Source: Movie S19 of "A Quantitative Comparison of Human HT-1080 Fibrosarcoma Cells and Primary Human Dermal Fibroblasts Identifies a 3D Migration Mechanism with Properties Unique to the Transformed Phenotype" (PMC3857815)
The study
The authors compare migration, shape, adhesion and cytoskeletal organisation of a tumour cell line and normal fibroblasts, on defined 2D surfaces and inside 3D matrices.

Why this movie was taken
It follows an HT-1080 cell at close range to document its protrusions in 3D. The cell is embedded in synthetic extracellular matrix, a poly(ethylene glycol) hydrogel (shear modulus 220 Pa) crosslinked with peptides that matrix metalloproteinases can cut and carrying 1000 µM of the adhesive peptide CRGDS. No drug treatment is mentioned. The frames are greyscale transmitted-light images and no fluorescent marker is mentioned, so grey levels show optical contrast, not a labelled protein. Single panel, labelled HT-1080, with a clock in h:min at top right. One frame every 10 min, 27 frames, from 00:00 to 04:20. Scale bar (top left) 25 µm.

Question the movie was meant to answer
How do the shape, protrusions and position of an HT-1080 cell change over time inside this 3D matrix?

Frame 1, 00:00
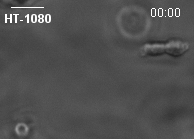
An HT-1080 fibrosarcoma cell sits fully enclosed in a PEG hydrogel whose covalent mesh, typically nanometres wide, is far too tight for a cell body to slip through. To move, the cell must normally cut the peptide crosslinks with matrix metalloproteinases, such as membrane-anchored MT1-MMP, push a protrusion into the softened gel by actin polymerisation or by actomyosin-driven pressure and blebbing, grip the CRGDS through integrins, and haul its nucleus forward, the bulkiest part. The movie asks how these steps combine: which protrusions form, whether they persist, and whether the body follows.

At the start the cell is already elongated and polarised along one axis, about 35 µm long and 10 µm wide, so it has probably already opened some space in the gel. A shallow waist divides it into two lobes, which could mark a tight point in the matrix or a contractile cortical ring; the wider lobe may hold the nucleus, though nothing here labels it. Both ends carry small, blunt, uneven projections rather than long thin extensions, and a faint one at the end facing the open gel may be an early protrusion. One frame cannot say which end leads. The ringed objects nearby are probably rounded cells or debris outside the focal plane.

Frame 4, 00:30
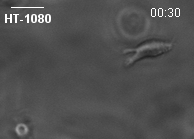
The cell now shows which end leads: it extends a forked front into the open gel and brings its body along, with the front advancing about 14 µm and the rear about 12 µm. Most of the rear's advance comes in the first 10 minutes, and the waist disappears in the same step, so the bulky lobe, perhaps with the nucleus, may have squeezed past a tight point. Relaxation of a contractile ring would also fit.

The leading end splits into two knobbly stubs by 00:10. The branch nearer the large ringed object reaches its full length by 00:20, then stalls and thins, while the other keeps lengthening and stays thicker. Probably each branch is driven by actin, perhaps with local MMP cleavage, with uncut gel left between them, and the thicker one is gaining adhesion and contents. The rear tapers and ends in a faint thread, probably a retraction fibre still held by integrins.

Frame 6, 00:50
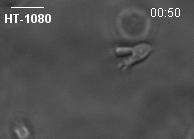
The HT-1080 cell now pulls in its rear faster than it extends its front. The rear advances about 15 µm, roughly two thirds of it in the last 10 minutes, while the branch tips gain only 5-6 µm, so the cell shortens from about 37 to 28 µm. Actomyosin contraction at the back, with release of integrin grip there, is the likely cause; the tapered tail is now a blunt end.

The branch nearer the large ringed object, which had stalled, lengthens again and swells to about twice its width, becoming a smooth, round-ended cylinder. Thickness at one moment is therefore a poor guide to which branch is winning. Contraction behind may be pressing cytoplasm into it, though MMP cutting that widens its channel would also fit. Faint threads ahead of its tip could be fine actin protrusions probing the gel.

The other branch persists and splits into two small prongs, so the cell has not yet chosen one path, and its body remains behind the fork.

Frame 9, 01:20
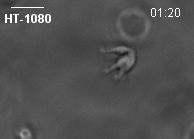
The HT-1080 cell now drives three protrusions into the gel at once while its rear keeps advancing, about 12 µm at a fairly steady pace. The fine threads ahead of the swollen branch have given way to a thin, knob-tipped process that reaches full length by 01:10 and then holds. This fits the probing idea, in which a slender extension, probably actin-driven, goes ahead of the thick part. Grip on CRGDS could explain why it holds, but neither adhesion nor MMP cutting is reported here, and the thin process has not widened. The two prongs of the other branch lengthen by roughly 10-12 µm into distinct arms, also ending in small knobs that could be adhesive sites or little blebs.

The body has reached the fork and is bent into an arc around the gel between the branches, consistent with uncut matrix blocking it while contraction pulls from several anchored arms. By 01:20 the swollen branch has narrowed and more of the bulk lies at the base of the two-armed side. Its earlier swelling was therefore temporary and not a commitment to that path. Cytoplasm, possibly with the nucleus, may be shifting toward the two-armed side, but all three arms persist.

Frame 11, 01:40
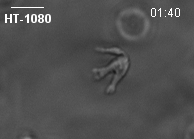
The HT-1080 cell is now committing most of its bulk to the two-armed side, and extension there outpaces the rear. The arm farthest from the large ringed object lengthens by about 11 µm and its neighbour by about 9 µm, both across the two 10-minute steps, while the rear advances only about 5 µm, so the cell spreads out again. This supports the earlier suggestion that cytoplasm was shifting this way. The thickest part of the body, probably including the nucleus, sits where these two arms meet.

The arm nearest the ringed object joins the body through a neck that thins markedly by 01:30. Cortical contraction or a tight gap in uncut gel could cause this. That arm is not retracting, because its tip stalls and then gains about 4 µm, so integrin grip and actin growth probably continue there.

The neighbouring arm's tip splits into two prongs, and the farthest arm ends in a swollen knob by 01:40, so branching repeats at the tips as the cell keeps testing new paths.

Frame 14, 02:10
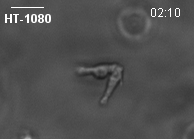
The HT-1080 cell now abandons one of its three paths. The arm nearest the large ringed object, about 20 µm long, becomes beaded behind its thin neck at 01:50 and is gone by 02:00. My earlier reading that it still had secure grip did not hold for long. Its integrin adhesions probably let go and its actin core collapsed, so that cortical tension reeled it in. No fragment remains in view, though pinching off out of focus cannot be excluded.

The neighbouring arm extends steadily by about 12 µm, loses its side prong and gains a rounded bulge by 02:10. The bulge could be the nucleus or cytoplasm pressed forward, but an oval feature also persists near the fork, so the nucleus cannot be placed. The farthest arm gains roughly 9 µm. Its tip splays into short fingers by 02:00, then resolves into one knob, as if briefly probing the gel.

With both arms still advancing, the body remains bent at the fork, probably pulled two ways around uncut matrix.

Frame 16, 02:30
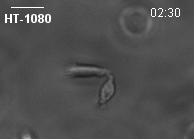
The HT-1080 cell now empties its fork and splits its bulk between the two arms, ending as two thick segments joined by a neck about 3-4 µm wide. The bend advances about 10 µm and its trailing thread is gone by 02:20, so actomyosin contraction with release of rear adhesions probably continues there.

An oval swelling with internal detail moves from the fork down the farthest arm, roughly 8-10 µm and then 5 µm. It keeps its form as it travels, which makes it the better nuclear candidate, although nothing labels it. The neighbouring arm's bulge stays put until 02:20, then evens out into a broad cylinder, which fits cytoplasm, although a squeezed nucleus could look similar.

The neighbouring arm's tip gains about 7 µm, while the farthest arm's splays into fingers, gains 2-3 µm and then stalls. Both ends probably hold by integrins while each pulls on the narrowing neck. That favours a tug-of-war, which could end with one arm giving way or with the cell tearing into two pieces: in a companion movie, an HT-1080 cell in this gel splits at such a fork, leaving one piece without a nucleus. Division is less likely, because a dividing HT-1080 cell in the same gel first rounds into a ball, and this cell did not.

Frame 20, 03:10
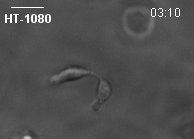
The HT-1080 cell now stretches apart along its two paths, with the neighbouring arm pulling ahead. That arm's tip gains about 15 µm, mostly after 02:40, and its thick segment follows, while the oval swelling in the farthest arm shifts only 2-3 µm. The neck between them lengthens to roughly 10 µm and thins to about 2 µm, as expected of a tether under tension between two integrin-anchored ends. No break is visible, so the tug-of-war continues. The thin neck also makes a split into two pieces possible: dendritic cells that fail to pull back competing protrusions advance in more than one channel and rupture into motile fragments (PMC7265309).

The neighbouring arm also steers. Its tip splays into several fingers by 02:50, then the one on the farthest arm's side broadens into a lobe while the others shrink or merge, and by 03:10 a single blunt tip points that way. Probably the finger with better grip or softer, MMP-cut gel wins the cytoplasm. The fingers may be actin-driven or bleb-like; HT-1080 cells in a similar gel form bleb-like bulges at the front that change within minutes, too fast for frames 10 minutes apart to follow.

The farthest arm's tip stays nearly stalled until 03:00, then extends a blunt lobe. It therefore still competes rather than serving as a passive rear.

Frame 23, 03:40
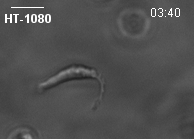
The HT-1080 cell now settles its tug-of-war by withdrawing its bulk from the farthest arm, back around the bend and into the neighbouring arm. That arm's tip leads first, gaining about 9 µm by 03:30. The farthest arm's swelling barely moves at 03:20, spreads into a shortened, wider neck by 03:30, then clears the bend by 03:40, its rear edge moving about 19 µm in one step. Actomyosin contraction in the losing arm probably squeezed its contents through, although tension from the advancing arm could have drawn them out; an already opened channel would need little new cutting. If the swelling held the nucleus, as I suspected, the cell reversed it out of a path it had entered.

The farthest arm's tip narrows but stays in place, now joined to the cell by a beaded, spiky thread about 25-30 µm long. Its integrins therefore probably still grip CRGDS, making the thread a retraction fibre.

The two thick segments merge into one body about 44 µm long, so the cell has neither divided nor torn into two pieces. The thin neck was a passage that could widen again and carry contents back.

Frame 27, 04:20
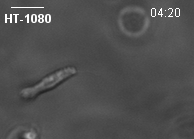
The HT-1080 cell now finishes abandoning the farthest arm and becomes a single straight body travelling along the winning path. The thread's far tip lets go by 03:50, so the grip I inferred was short-lived. It then retreats around the bend by about 9 and 16 µm in successive steps, nearly stalls at 04:10, and is absorbed by 04:20. That stop-and-go suggests integrin adhesions failing one after another under actomyosin tension. Short beads and spikes along it are probably membrane bunching up or remaining attachment points. A faint line behind the rear could be a last retraction fibre or the edge of the emptied channel.

The front gains about 15 µm, fastest after 04:10 as the tail disappears, perhaps because a rear anchor was released. The body's rear keeps pace, so its length stays about 45 µm. The tip swells into a knob ahead of a slight waist, and an oval region behind it may be the nucleus. The cell has thus sampled several paths and moved its whole body into one.

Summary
An HT-1080 cell in a cleavable gel moves by pushing out several protrusions, keeping one and drawing its body after it. Protrusion is probably driven by actin, internal pressure and MMP cutting, grip by integrins on CRGDS, and retraction by actomyosin, though none of these is labelled. In a companion movie, HT-1080 cells given the myosin II inhibitor blebbistatin in the same gel mostly stay in place, which fits a need for contraction. The elongated cell forked by 00:10 and pulled in its rear by 00:50. It held three arms by 01:20, with its body bent at the fork, then lost the arm nearest the ringed object between 01:50 and 02:00. From 02:10 to 03:10 its bulk split between the two remaining arms, joined by a neck that thinned to about 2 µm. The neighbouring arm advanced faster, and by 03:40 the farthest arm's contents had returned around the bend to join it, so the cell neither divided nor split. The remaining thread detached at its tip by 03:50 and was absorbed by 04:20. The cell ended straight, about 45 µm long, having moved roughly 90 µm.

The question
The movie answers this clearly for one cell, as seen in projection. The cell's shape cycles from a single spindle (00:00) to a compact fork (00:50), a bent two-armed form (02:10), two segments on a thin neck (03:10) and a spindle again (04:20). Its protrusions are several, branched and mostly temporary: two of three main arms were lost, the second only after holding much of the cell's bulk. Its position shifts by about 90 µm in 4 h 20 min, roughly 21 µm/h net, always away from its start. The movie does not show movement in depth, the nucleus, adhesions or matrix cutting, and one cell cannot represent the population.

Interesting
1. The cell reversed a large swelling out of the farthest arm (03:20 to 03:40) and stayed whole, whereas another HT-1080 cell in this gel, in a companion movie, split at a fork into two moving pieces. The reversal is clear; whether the swelling was the nucleus is uncertain. Dendritic cells use microtubules and local actomyosin contraction to withdraw losing protrusions, and rupture without this control (PMC7265309). Whether HT-1080 cells do the same is a guess. A labelled histone, local myosin inhibition and nocodazole would test it, scoring reunion against splitting.

2. Tips repeatedly splayed into short fingers and then resolved into one lobe (farthest arm by 02:00, neighbouring arm 02:50 to 03:10). This could be local selection by grip or gel softness, or bleb-like bulges caught at different stages, since HT-1080 cells in a similar gel change such bulges within minutes. I am confident of the pattern but not the cause. Frames every few seconds with labelled actin, a fluorogenic MMP-cleavable peptide in the gel, and altered CRGDS or crosslink density would help separate the causes.

3. The front nearly stopped (about 1 µm) from 04:00 to 04:10, when the tail stalled, and advanced fastest (about 6 µm) after 04:10, as the tail was absorbed. Losing a rear anchor may free tension, membrane or cytoplasm for protrusion. Confidence is low, because the front had moved only about 4 µm per step while the tail was recoiling quickly before that, and this is one cell. Laser-cutting trailing threads in many cells, while measuring front speed and gel strain with embedded beads, would test it.

